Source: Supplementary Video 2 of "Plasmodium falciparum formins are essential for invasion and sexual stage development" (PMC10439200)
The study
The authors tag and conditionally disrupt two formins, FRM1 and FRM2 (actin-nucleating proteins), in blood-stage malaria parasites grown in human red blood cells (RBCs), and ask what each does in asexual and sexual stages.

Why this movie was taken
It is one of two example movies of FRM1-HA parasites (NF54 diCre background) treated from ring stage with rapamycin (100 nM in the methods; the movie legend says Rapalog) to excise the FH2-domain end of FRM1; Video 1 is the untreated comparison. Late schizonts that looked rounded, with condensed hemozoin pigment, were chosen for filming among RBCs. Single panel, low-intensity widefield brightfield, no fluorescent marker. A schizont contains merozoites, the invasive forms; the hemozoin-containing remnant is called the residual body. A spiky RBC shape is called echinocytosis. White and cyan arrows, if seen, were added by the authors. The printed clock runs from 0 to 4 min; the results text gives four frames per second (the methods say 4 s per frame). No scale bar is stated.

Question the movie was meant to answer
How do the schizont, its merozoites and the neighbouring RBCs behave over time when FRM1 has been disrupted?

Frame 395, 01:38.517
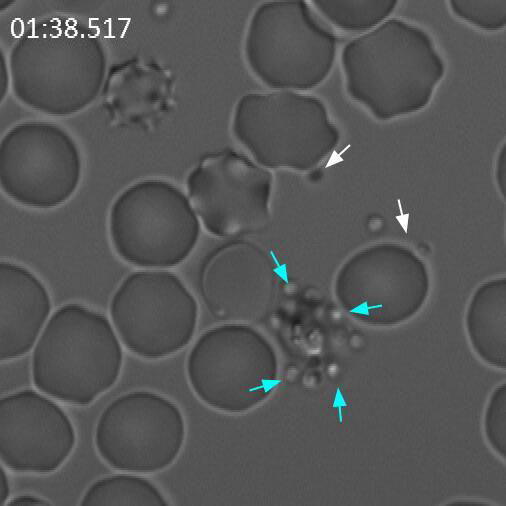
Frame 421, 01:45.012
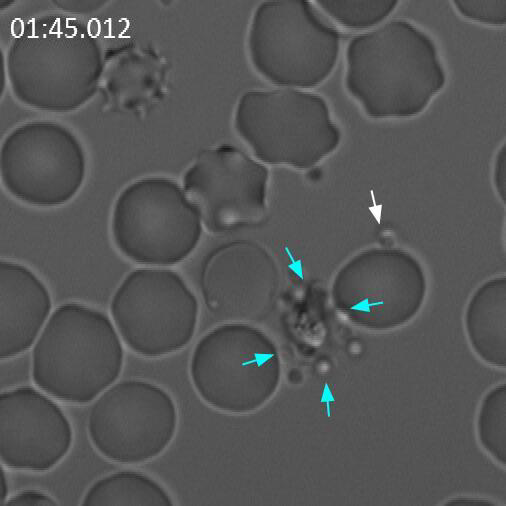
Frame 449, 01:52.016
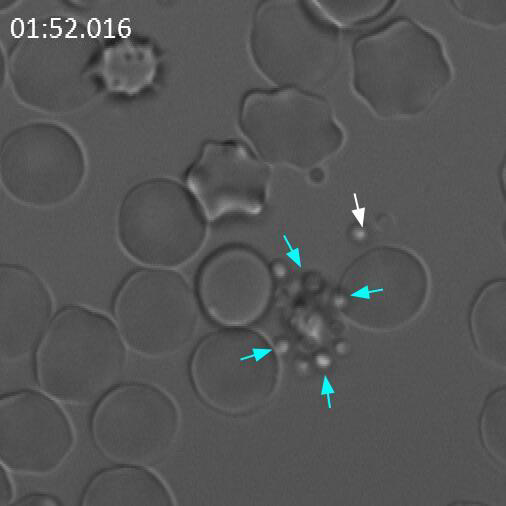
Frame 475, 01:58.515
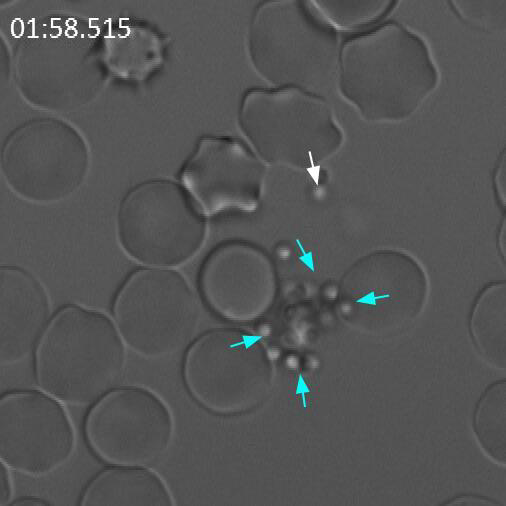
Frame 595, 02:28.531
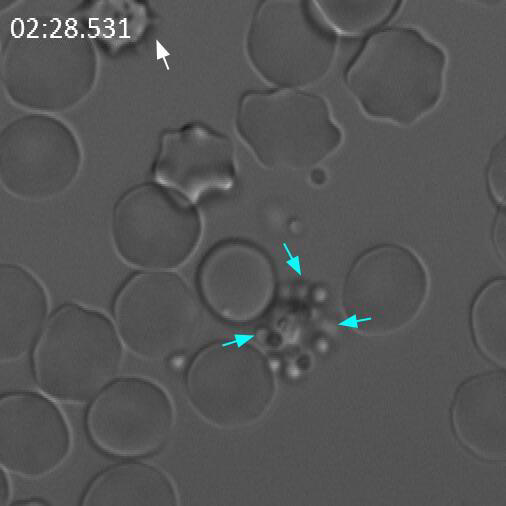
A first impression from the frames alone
The only long-lasting RBC attachment may be adhesion to glass beside a stationary cell. Seen: this merozoite holds its place for nearly 145 s with the same dark contrast as the fixed one near the residual body. The angular RBC is itself almost stationary, so shared movement cannot show that they are joined, and in some frames the merozoite looks slightly off the rim. Earlier (about 01:07 to 01:15) another merozoite crossed this RBC without staying. My summary treated this contact as durable attachment without deformation, which is the main evidence for an arrest after attachment. Inference: if it is glass-bound, the movie shows only weak, reversible RBC contacts, and the block could lie earlier, at strong attachment or apical reorientation.

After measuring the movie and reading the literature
Parasite beside red cell probably holds glass
One malaria parasite that seems to cling to a red cell for over two minutes does not move when that cell shifts and turns, so it is probably held by the glass rather than firmly by the cell, although the film cannot show the glass bond itself.

The deciding test, whether the merozoite sits on glass, cannot be run on a single focal plane. What can be tested is whether it moves with the red cell, and that was measured for one merozoite in one movie.

This merozoite, released from the FRM1-disrupted schizont, drifts to an angular red cell, stops at its edge at about frame 382 and stays some 144 seconds, to the end. The first reader thought the cell too still to tell attachment from adhesion to glass. In fact the cell rocks between about -4 and +6 degrees and its edge shifts by several pixels.

Over the last 100 seconds the merozoite does not follow. Its movement per unit of edge movement is 0.09 to 0.14, with no upper 95% limit above 0.48, while the directly measured edge follows the fitted cell movement with slope 1.01. When the cell turned 3.5 degrees and the edge moved over two pixels, the merozoite stayed put within error.

Several measurements are less kind. Before the refocus, the merozoite correlated with the edge at 0.43 to 0.51, over only 15 frames. In frames 851-885 it agreed with the edge in x but moved oppositely in y. It jiggles ten times more than tracking error, and it stopped just as it met the red cell. A slack tether, or contact with both surfaces, therefore remains possible. A firm bond in this period is unlikely.

The other movies help by example. In Video 3 one similar dark merozoite keeps its place while the neighbouring red cell drifts off, leaves it in open space and returns. The numbers there come from a bounded tracker and lend only support. In the untreated Video 1 one candidate looks similar by eye, but its contaminated track partly correlated with the red cell, so it is equivocal.

Glass adhesion is the best reading for this merozoite, at about two in three. The glass bond and its cause are inferred. The biological consequence is modest: the authors already state that FRM1-disrupted merozoites cannot bind new red cells and told a reviewer that they saw no attachment. The result weakens one apparent counterexample. It does not support, and from one cell cannot rule out, an arrest after attachment like that reported for Myosin A loss. Nor are all contacts shown to be brief: an arrowed merozoite in Video 3 remains on a red cell for minutes, untested. Fig. 2 does not plot attachment; the supplementary figure pages were not viewed. Optical tweezers, already used to measure merozoite attachment, would settle the question.

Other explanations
(1) Loose, compliant tether to the RBC, about 0.2. For: arrest on meeting the rim, confined jitter, early correlation. Against: its anchor's slow shift should still be followed; 4 s mean slopes were 0.14-0.26. Not excluded, as RBC excursions are under about 0.5 um.
(2) Contact with both RBC and glass, about 0.1. For: arrival at the rim. Against: no measured RBC pull.
(3) Firm RBC attachment through frames 561-961, about 0.04. Against: slopes near 0. A firmer bond before the refocus is not tested.
(4) Artefact or image-fixed dirt, about 0.01. Against: the object is seen arriving.
The first reader's wider inference, only weak, reversible contacts and an earlier block, is not established by one merozoite. In Video 3 an arrowed bright merozoite stays on one RBC from frame 121 to at least 1021; bonding there was not tested.

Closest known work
Nearest: PMC10439200 (source, opened) already says that treated merozoites do not attach; what is left as new is only that 1 apparent lasting contact in Video 2 does not co-move with its RBC.
PMC7644091 (opened): MyoA-disrupted merozoites arrest after attachment. Differs: attempts there are scored by echinocytosis, absent here.
PMC11449297 (opened): optical tweezers measure merozoite-RBC detachment on coverslips coated to reduce RBC sticking. Same logic as the missing test; not FRM1.
PMC13212327 (review, opened): cites Yahata et al. 2021 for merozoites gliding on substrates. Same: merozoites engage artificial surfaces. Differs: motile. Yahata itself not opened.
PMC4344246 (opened at cytochalasin passages): 88.4% of cytochalasin-D-treated merozoites deform RBCs weakly or not at all; no glass test.

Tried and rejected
Darkness-centroid tracking replaced by LoG peak fitting. Frames about 465-485 unusable because a printed arrow crosses the merozoite. Registration before frame 561 dropped for poor fit. A second RBC as drift reference was not used further. Residual-body merozoite is not a fixed reference: it drifts. First Video 3 track jumped to neighbours; the redo was bounded and is biased toward stillness. Video 1 track contaminated, its 0.46 reported as adverse. No known RBC-bound merozoite was tracked as a positive control; the rim served, so sensitivity to a compliant bond is unproven.

